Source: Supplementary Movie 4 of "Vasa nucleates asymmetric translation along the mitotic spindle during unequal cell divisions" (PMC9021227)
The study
The authors follow and manipulate Vasa protein in live Strongylocentrotus purpuratus embryos, to test what it does at the mitotic spindle during equal and unequal early cell divisions.

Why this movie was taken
Embryos were injected with mRNA for Vasa fused to Kaede, a protein that is green until violet light (405 nm) irreversibly converts it to red, shown here as magenta. Magenta marks Kaede-Vasa present at conversion; green marks unconverted Kaede-Vasa, including any made later. Conversion was aimed at spindles of vegetal blastomeres, which divide unequally into a large macromere and a small micromere between the 8- and 16-cell stages. The red circle labelled 1A appears to be a conversion region. A 2D projection time series (confocal, one stack per min, about 90 slices 0.44 µm apart) is followed by a rotating 3D reconstruction, used to check where conversion occurred. The first frame is stamped 0 s. Scale bar 10 µm.

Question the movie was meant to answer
How do the converted and unconverted Kaede-Vasa signals behave over time on the two sides of the spindle during an unequal division?

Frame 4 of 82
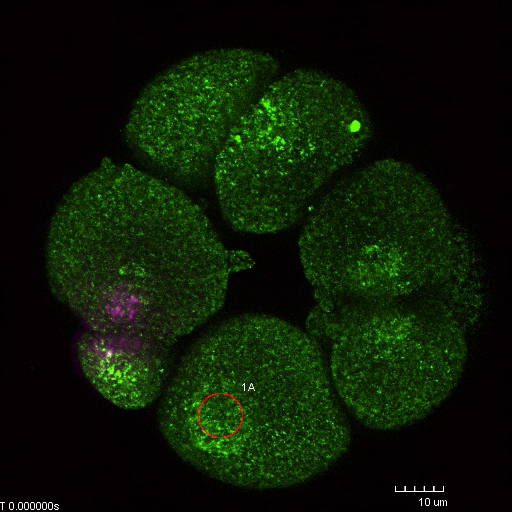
Vasa is a DEAD-box RNA helicase best known from the germ line. In early sea urchin embryos, other work places it on the mitotic spindles of all blastomeres and then enriched in the micromeres, whose descendants, the small micromeres, contribute to the germ line [PMC12925329]. Micromeres arise because the vegetal blastomere's spindle sits close to the vegetal cortex, so the furrow pinches off a small cell and leaves a large macromere. Spindle Vasa is thought to promote local translation of mRNAs there. Kaede conversion marks a pool of existing Vasa, to test whether it stays, spreads or is partitioned, and whether unconverted Vasa replaces it through movement or new synthesis.

The embryo is passing from 8 to 16 cells, with its blastomeres out of step. One vegetal blastomere is already dividing unequally: converted Vasa lies in two patches flanking the boundary between its large and small parts, while granular unconverted Vasa is concentrated in the prospective micromere, beyond the converted patch. That asymmetry therefore exists at the first time point, but one frame cannot show how it arose. The neighbour carrying region 1A is undivided, with unconverted Vasa gathered off-centre, probably around its spindle, and no converted signal. A further pair, dividing more equally, has a Vasa cloud on each side of its cleft, and another pair lies pressed together along a closed cleft. The cleaving macromere carries a bleb on its inner face, and the more equally dividing pair blebs beside its cleft, so cortical blebbing accompanies both kinds of cleavage.

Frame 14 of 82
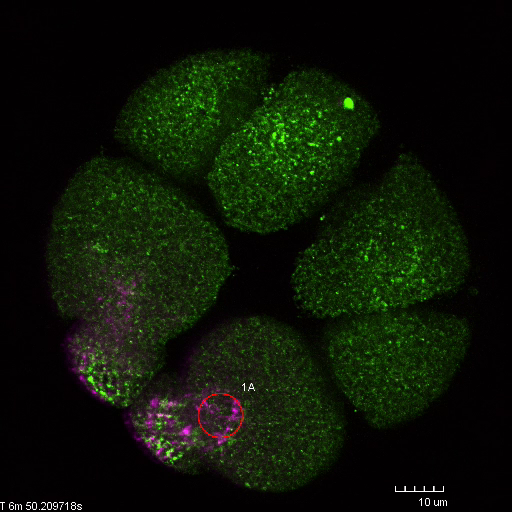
The vegetal blastomere carrying region 1A goes through its unequal division, and most of its granular, probably spindle-held Vasa ends up in the forming micromere. By 1.5 min converted Vasa fills the region and extends roughly 3 µm beyond it all round, through fast movement or stray conversion; its apparent lean toward the vegetal cortex is not real, because the converted signal is displaced by about 2 µm relative to the unconverted one. From about 2 to 5.5 min it becomes streaky, suggesting association with spindle or astral microtubules, and the pool's centre shifts 4 to 5 µm vegetally. By 6 min 50 s a furrow has formed. Once the offset is allowed for, the micromere's bright converted and unconverted granules are largely the same granules, a match that was poor at 40 s and grew over the next minutes, as if Vasa exchanges among them. A smaller converted remnant stays on the macromere side. Existing Vasa can therefore supply the micromere, though transport, selective retention and cytoplasmic flow remain possible. The mixture does not reveal new synthesis.

In the earlier-dividing vegetal cell, the converted patches blur and then dim, while unconverted granules stay concentrated at the micromere's outer side. Its bleb and those beside the more equal pair's cleft withdraw by about 2 min. That pair's daughters flatten together but clear Vasa at different rates: one loses its cloud within about 1.5 min, while the other still holds bright granules at 6 min 50 s.

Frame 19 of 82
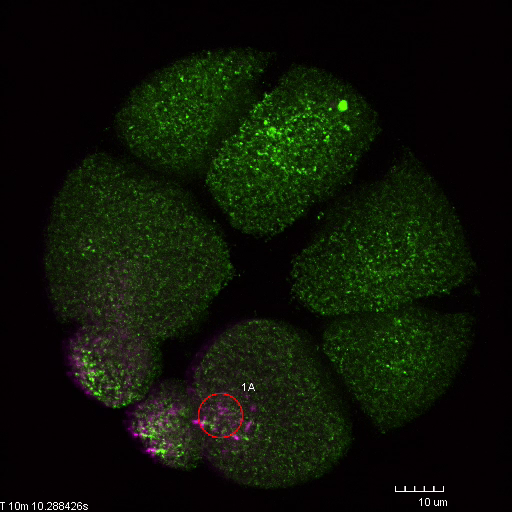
The vegetal blastomere carrying region 1A completes most of its cleavage, and its micromere keeps a much denser Vasa pool than the macromere. As the furrow narrows and the micromere rounds up, its streaks of Vasa become a scatter of granules by about 8 to 9 min, most of them carrying both converted and unconverted protein. This fits Vasa losing its alignment as the spindle and asters disassemble, though microtubules are not labelled.

Some converted Vasa remains on the macromere side, clustered near the division plane, so partitioning is biased rather than absolute. Those granules also carry some unconverted Vasa, nearly twice the level of the surrounding haze against about three times in the micromere, so limited mixing reaches the remnant without rebuilding a micromere-like pool. The converted granules stay bright through 9.5 min and dim in both daughters only at 10 min 10 s, through dispersal, focal drift, bleaching or turnover.

At 7.5 to 8 min the macromere pushes out small blebs that retract within about two minutes, as the other macromere's bleb did earlier, probably where cortical tension gave way during furrowing.

In the earlier-dividing cell, macromere-side Vasa fades to a haze while its micromere stays granular. The more equal pair's slower daughter now loses its bright granules too.

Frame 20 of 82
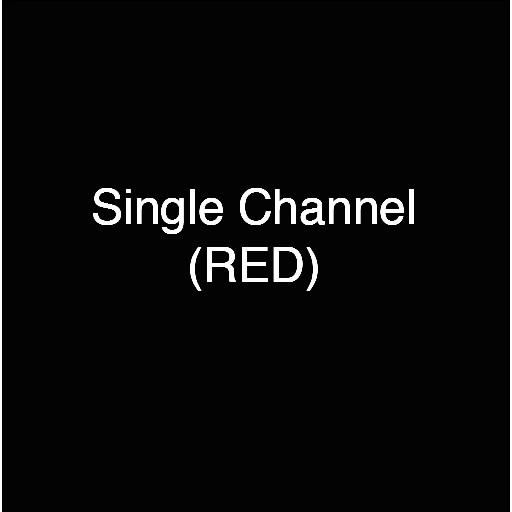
No embryo is shown here: a title card announces the converted Kaede-Vasa signal on its own, so there is no new cell behaviour to report after about 10 min.

The converted pool alone is informative because conversion is irreversible and newly made Vasa starts unconverted. Unless stray violet light keeps converting protein, this pool can only move, disperse, bleach or be degraded. A rise in the micromere matched by a fall on the macromere side would therefore favour redistribution of existing Vasa, whereas fading on both sides without a gain elsewhere would point to dilution, bleaching, turnover or loss from focus. The merged view left this unsettled, because the micromere's granules carry both forms and strong unconverted signal could mask weak converted signal. Converted Vasa by itself cannot reveal new synthesis, which would have to be judged from the unconverted pool.

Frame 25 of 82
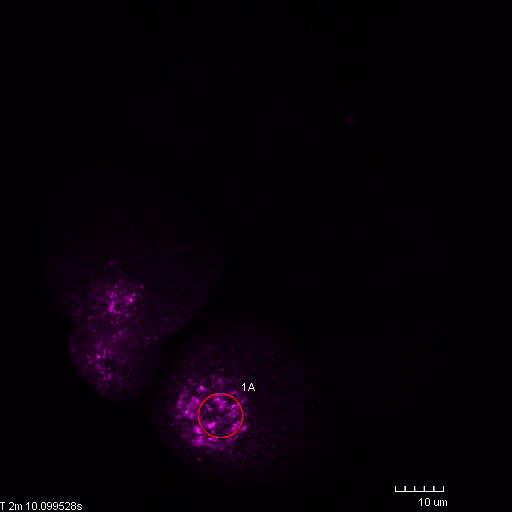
The movie replays from 0 s with converted Vasa alone, showing that Vasa in blastomere 1A forms a granular, held pool that is nonetheless mobile. The region is blank at 0 s. By 40 s, converted granules fill it and form a broader halo around it, so the early spread noted before was already present then. Such quick spread could be diffusion of a soluble fraction, or stray violet light converting Vasa around the target.

By 2 min 10 s the granules are coarser, the pool is brighter, and a faint haze now reveals much of the blastomere. Allowing for the offset between the two signals, the pool is still centred on the region, so it has not yet moved vegetally. The continuing rise, with a matching fall in unconverted Vasa, suggests conversion was not finished at 40 s. Together this suggests Vasa partly anchored, probably on spindle or astral microtubules, and partly exchanging with cytoplasm.

In the earlier-dividing cell, two compact converted clusters separated by a clear gap loosen. Haze enters the macromere and blurs the gap, and granules spread outward within the micromere. Both daughters lose compactness, fitting release as the spindle disassembles, with no clear net transfer into the micromere.

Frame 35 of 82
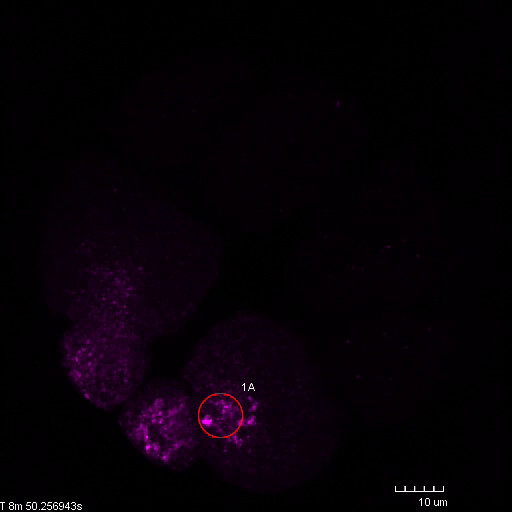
Blastomere 1A divides its converted Vasa unequally, and most of the bias is in place before the furrow cuts. From about 2 to 4 min the granules align into streaks, and by 5.5 min the pool's centre has moved 4 to 5 µm vegetally. The pool has then split into a dense vegetal mass and a sparser remnant around 1A, and at 6 min 50 s the furrow falls between them. The vegetal share of the granular pool climbs from somewhat under half at 40 s to about two thirds by 5.5 min, and rises no further as the furrow closes. Existing Vasa alone therefore supplies the micromere, probably by riding or being held on the vegetal spindle half and aster, with cytoplasmic flow possibly contributing. A thin converted haze also spreads through the large macromere, so the bias belongs to the granules rather than to all converted Vasa.

Transfer is not strictly one-way. One coarse granule, if it is the same one throughout, moves vegetally, lies at the neck at 7.5 min and ends in the macromere. The macromere remnant partly surrounds a dimmer area, perhaps a centrosome or reforming nucleus.

In the earlier-dividing cell, the macromere cluster thins to fine specks while its micromere fills with haze and keeps granules along its outer side. The micromere's share dips and then recovers to near its starting value, so continued spread or retention is likelier than large net transfer.

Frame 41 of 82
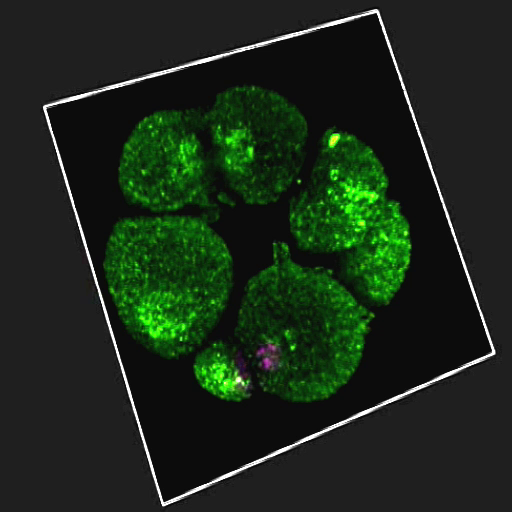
Late in division, Vasa's unequal partition holds without further visible enrichment. Converted Vasa in blastomere 1A's progeny stays bright to 9.5 min; at 10 min 10 s it has dimmed in both micromere and macromere, leaving a few coarse granules in each. In the earlier-dividing cell, the micromere softens into finer haze while the macromere cluster fades. The loss falls on the granules, which give up roughly a third of their signal, while the thin haze around them hardly changes. That favours dispersal of granules or focal drift over uniform bleaching, and fading on both sides without a matching gain gives no evidence of late transfer.

The reconstruction is not the next moment. Its vegetal neighbour is still undivided, with unconverted Vasa off-centre, so it probably shows the embryo near 0 s, before 1A's conversion, from the opposite side. Converted Vasa forms a compact macromere patch and a cluster along the micromere's facing edge, while dense unconverted granules fill the rest of the micromere. This places conversion close to the division plane and supports an existing micromere bias there. Elsewhere, Vasa clouds on both sides of clefts fit more equal partitioning between sister cells.

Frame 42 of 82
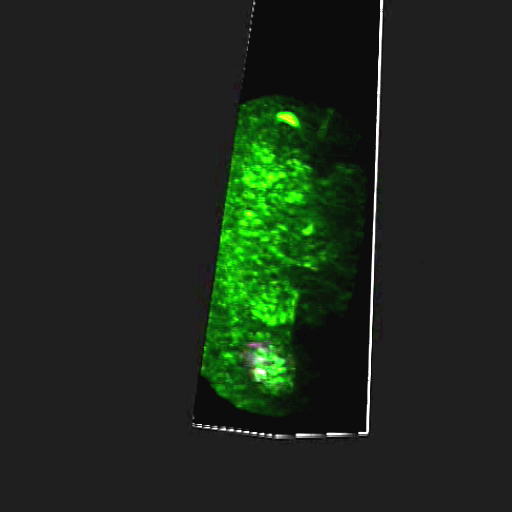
No time passes here: the same embryo has been turned nearly edge-on, so the cells have not moved and Vasa has not redistributed. What the side view adds is depth. Converted Vasa occupies a small patch within the imaged depth rather than a column running through the blastomere, and it overlaps or adjoins a dense cluster of unconverted granules, probably the micromere's pool. That supports conversion mainly of a local, spindle-associated pool. Violet light also crosses cytoplasm above and below its focus, so protein converted there was either sparse or quickly diluted, while Vasa held near the spindle stayed concentrated.

From this angle macromere and micromere lie over one another, so their shares of converted Vasa cannot be compared. Unconverted Vasa looks weaker on one face of the embryo, but signal loss with imaging depth could cause that, so it is not evidence of a Vasa-poor region.

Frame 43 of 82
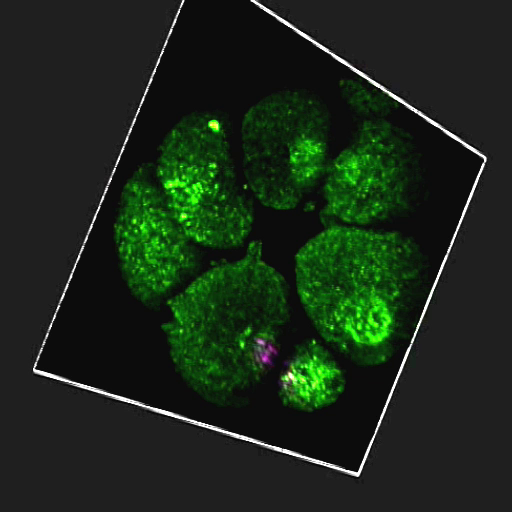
No time passes here either: the embryo has turned face-on again, and this view separates the two Vasa pools that overlapped edge-on. In the earlier-dividing cell, converted Vasa sits on both sides of the division plane, so what looked like one patch from the side is two. The macromere's patch is compact and streaky, with streaks running roughly toward the micromere, as expected if Vasa were held along remnant spindle microtubules. Little unconverted Vasa overlaps it, suggesting near-complete conversion with little refilling so far. At the micromere's facing edge the two forms overlap, and unconverted granules pack the rest; partial conversion or mixing could both explain that.

The undivided neighbour still shows no converted Vasa, supporting a time near 0 s. Its unconverted Vasa forms a bright crescent around a dimmer core near the vegetal side, perhaps outlining a centrosome or spindle pole. That hints that Vasa is polarised before any furrow forms.

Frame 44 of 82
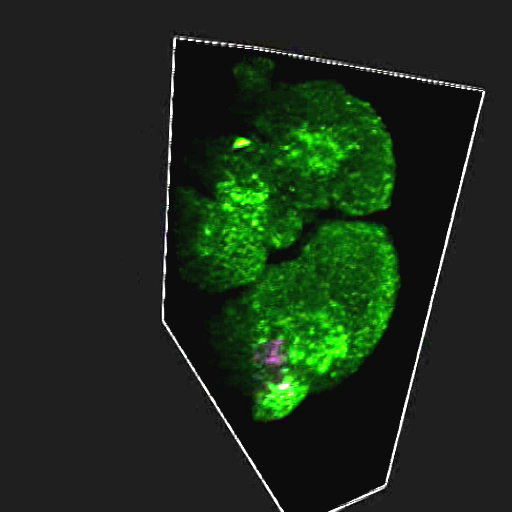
No time passes here: the embryo is turned to an oblique view, so Vasa has not moved. In the earlier-dividing cell, converted Vasa still forms a compact macromere patch and a separate spot on the micromere's facing side. This strengthens the case that conversion caught a local pool near the division plane rather than a full column of cytoplasm. A faint trace of converted signal between the two may be Vasa on the remnant midzone, or simply the dim edges of both pools seen overlapping.

The dense unconverted granules beside the macromere patch probably belong to the undivided neighbour lying over it, so they do not show unconverted Vasa refilling the macromere. The neighbour's crescent now looks like a filled, granular cluster without a clear dim core. Its Vasa remains concentrated vegetally, but the hollow shape depends on viewing angle, so my reading of an outlined centrosome or pole stays tentative.

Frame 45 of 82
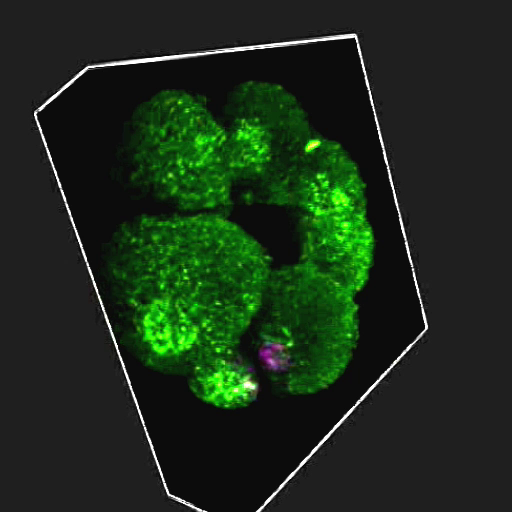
No time passes here: the embryo has been turned further, and the macromere now stands clear of its undivided neighbour. The dense unconverted granules that lay beside the converted patch in the last view stay with that neighbour, confirming that they were an overlap and not refilling of the macromere. The macromere's own unconverted Vasa is mostly thin haze, with a few short streaks on the animal side of the patch. These may be Vasa on astral microtubules just outside the converted spot.

A dark cleft now separates the patch from the micromere, and the faint converted specks lie along the micromere's edge. That weakens my suggestion of Vasa on a remnant midzone, though a thin bridge could be hidden. The micromere keeps its dense unconverted pool, overlapping converted Vasa only at the facing edge.

The neighbour's Vasa again surrounds dimmer areas, consistent with a pole or centrosome, but still unproven.

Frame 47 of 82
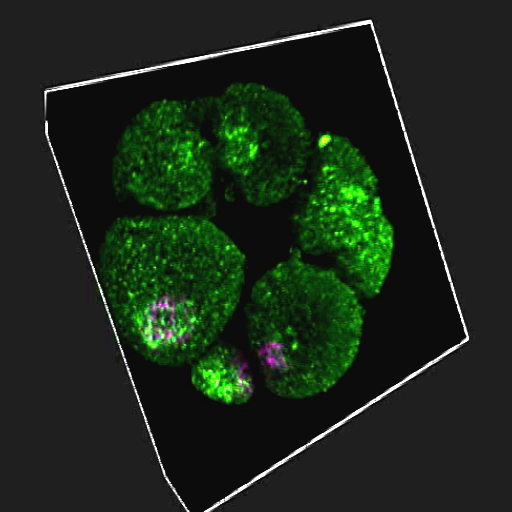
Vasa in blastomere 1A has now been converted, so the reconstruction, which held a single moment near 0 s until now, is advancing in time as well as turning. Converted granules appear abruptly in the off-centre cluster while the viewing angle hardly changes, which fits violet light converting Vasa already there rather than Vasa moving in or being made.

Converted Vasa forms a broken meshwork around dimmer gaps, mixed with unconverted granules that persist especially along the vegetal side. The cell is still undivided, so Vasa is concentrated vegetally before the furrow forms, probably on the spindle and its vegetal aster. Most of the surrounding cytoplasm shows no obvious converted signal, supporting a largely held pool, although a dilute soluble fraction could be missed.

In the earlier-dividing cell, both converted patches remain flanking the cleft. The micromere's is more evident along its facing edge, but the changing view prevents reading that as transfer.

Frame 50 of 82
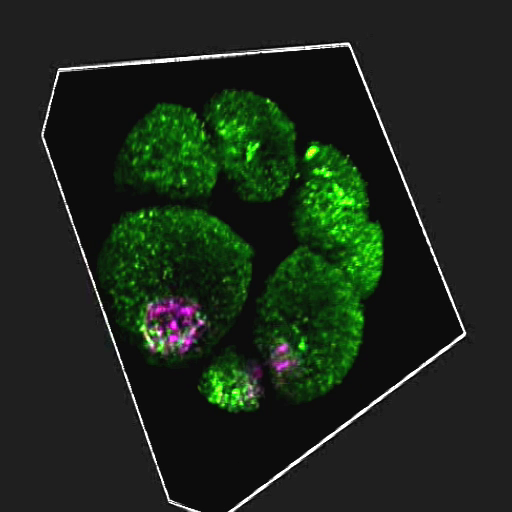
Vasa in blastomere 1A stays concentrated in one vegetal domain while its converted share rises, well before any furrow appears. The sparse converted meshwork becomes dense and coarse-grained, with most of the rise coming early in this interval. Unconverted Vasa loses ground in the same area, remaining mainly along the vegetal edge. That reciprocal change fits further violet conversion of Vasa already there better than recruitment from elsewhere, although the turning view could alter apparent brightness. The dense domain barely broadens and most of the cytoplasm still shows no obvious converted signal, so much of this Vasa is probably held, perhaps on the spindle and asters. The unconverted rim could be Vasa outside the violet target or fresh exchange at the vegetal aster.

In the earlier-dividing cell, the macromere's converted patch thins and breaks into a few clumps, consistent with release from a disassembling spindle. Its micromere keeps dense unconverted granules, with converted Vasa still only at the facing edge, so transfer across the cleft is not evident.

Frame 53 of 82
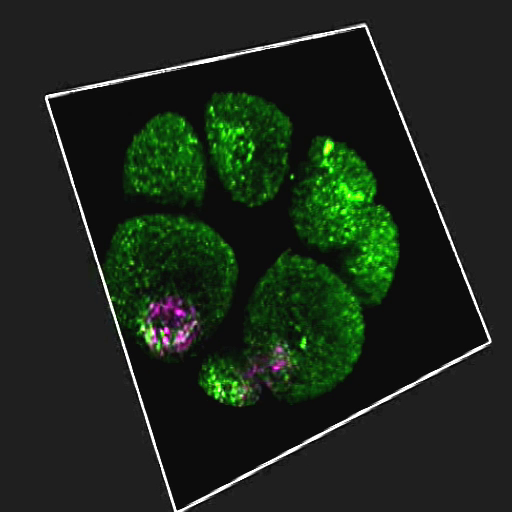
Vasa in blastomere 1A remains one vegetal pool in an undivided cell, but it is no longer uniform. Converted granules thin out on the pool's animal side and are brightest, with short streaks, on its vegetal side, where unconverted Vasa persists along the edge. This matches the streaky, vegetally gathering stage in the time series. It fits Vasa held on spindle or astral microtubules around a less accessible core, perhaps a centrosome, though the turning view could change the apparent hollow.

In the earlier-dividing cell, the macromere's converted clumps spread and dim slightly, and faint converted Vasa now appears to span the neck to the micromere. Because the cleft looked clear until the embryo turned, a remnant midzone seen from a better angle, or overlap of the two edges, is likelier than new transfer. It does reopen the midzone idea I had weakened earlier. The micromere's dense pool is still mainly unconverted.

Elsewhere, a cleft becomes visible, chiefly through turning, in the pair beside the earlier-dividing macromere. This is the pair already pressed together at 0 s, not the one seen cleaving with a Vasa cloud on each side, and unconverted Vasa fills both its cells.

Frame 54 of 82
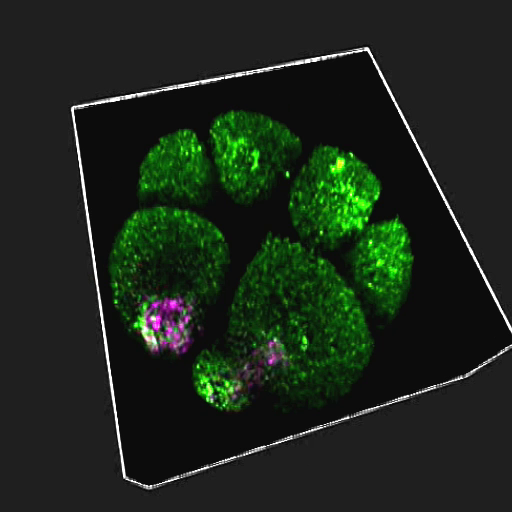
Vasa shows little clear change here; the embryo mostly tilts, so the useful test is which features survive a new angle. The earlier-dividing cell still has converted Vasa running as a faint granular band from the macromere patch across the neck to the micromere's facing side. That persistence makes Vasa on a remnant midzone or in a still-open cytoplasmic bridge more plausible, though overlapping edges are not excluded. The micromere's outer side remains mainly unconverted, so there is no sign of bulk transfer.

In blastomere 1A, the dim core on the animal side of the pool now looks largely filled, which weakens my reading of a less accessible core there. The pool itself stays vegetal, and overlapping converted and unconverted Vasa along one edge suggests mixing or partial conversion.

The pair beside the earlier-dividing macromere now shows a dark gap between its cells, with comparable unconverted Vasa in each. Turning exposes this gap; in the time series these cells lie together throughout, so cleavage has not just finished there.

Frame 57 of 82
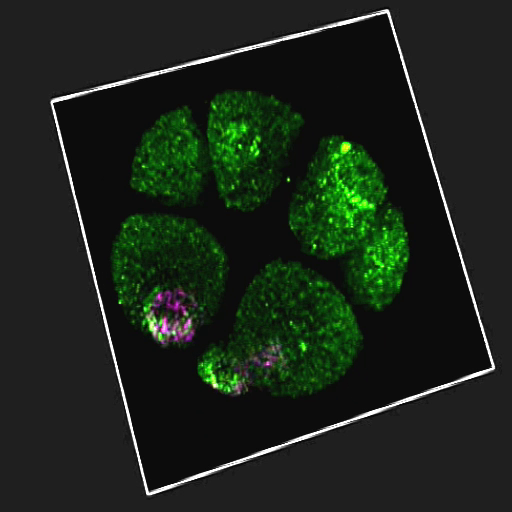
Vasa in blastomere 1A is still one vegetal pool in an undivided cell, but it now resolves into an arc of converted granules on the animal side and a set of short streaks on the vegetal side, separated by a dim core. The core looked largely filled when tilted and reopens face-on, so I was too quick to weaken it. It is probably a real region with less Vasa, perhaps around the chromosomes or a pole, although neither is labelled. The streaks run roughly along the animal-vegetal direction, as expected if Vasa were held on spindle or astral microtubules. Unconverted Vasa still lines one edge.

In the earlier-dividing cell, the macromere's converted patch and the band across the neck are paler and more broken, while the micromere shows no matching gain. Dispersal from a disassembling spindle fits, but bleaching or the new angle could contribute.

The pair beside the earlier-dividing macromere overlaps again, confirming that turning, not cleavage, exposed its gap.

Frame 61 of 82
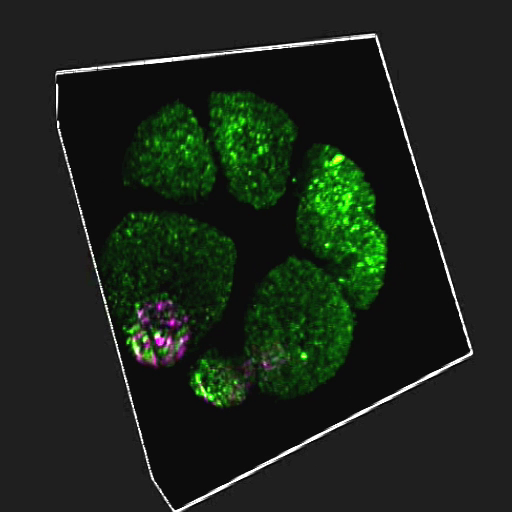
Vasa in blastomere 1A is now dividing into two unequal groups before any clear furrow cuts between them. A sparser set of converted granules stays on the animal side, and a denser mass of coarse granules, mixed with unconverted Vasa, gathers at the vegetal cortex. The dim gap persists as the view tilts and matches the split seen near 5.5 min in the time series. Vasa probably follows the separating spindle halves, with the vegetal aster holding more, though neither is labelled.

In the earlier-dividing cell, the micromere rounds up and its neck narrows. Its unconverted granules spread from the outer edge through much of the cell, while converted Vasa fades in the macromere and across the neck without a matching micromere gain. This fits release after spindle disassembly better than late transfer.

The notch in the pair beside that macromere becomes shallower as the view turns, with no sign of a shape change in the time series. In the more equally dividing pair, which lies on 1A's other side, the brighter daughter's Vasa loosens into a scatter while the cleft stays open, as expected when a spindle releases it.

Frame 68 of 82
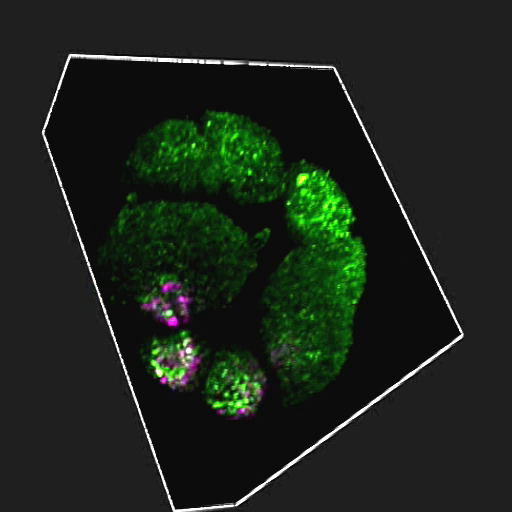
Blastomere 1A completes most of its unequal cleavage, and the furrow cuts through the gap that Vasa had already opened between its two groups. The pool first lengthens and narrows at the waist, then a thin neck holds one coarse converted granule, which ends at the macromere's edge beside a dark cleft. This supports the earlier reading that this granule goes to the macromere, although the final turn also helps expose the cleft. The micromere keeps densely mixed converted and unconverted granules around a dimmer centre, perhaps a centrosome or reforming nucleus. The macromere's cluster remains mainly converted but includes a few unconverted granules, so some unconverted Vasa reaches it without rebuilding a dense pool.

As the furrow forms, the macromere bulges on its side away from the micromere and extends a bleb, probably where contraction raises pressure beneath a weak patch of cortex.

In the earlier-dividing cell, the macromere's converted patch nearly disappears. Its micromere shows more converted signal only after the turn, which brightens both forms, so this is not evidence of late transfer.

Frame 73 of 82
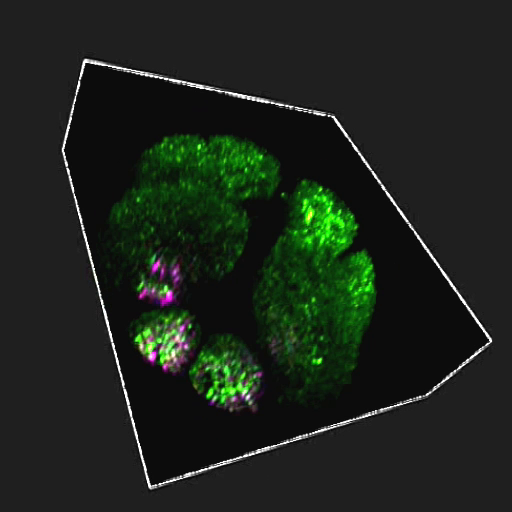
Blastomere 1A's daughters settle after cleavage, and the macromere's cortex recovers: its bleb shrinks abruptly to a stub and then disappears, as in the time series. The loss begins with little change in viewing angle, so it is probably true retraction, perhaps by actomyosin rebuilding beneath the membrane, though neither is labelled.

Vasa's partition holds. The dark cleft stays open as the embryo tilts, with converted granules clustered on the macromere side and a dense mixture in the micromere. The micromere's brightest overlapping granules give way to a more even scatter and its dim centre fills in, which could reflect dispersal or simply the new angle. Granules in both daughters finally look elongated, but poorer resolution in depth stretches them in oblique views, so I would not read this as microtubule alignment; some streaks I described in earlier tilted views deserve the same caution.

In the earlier-dividing cell, only a faint converted trace remains in the macromere, without clear late transfer.

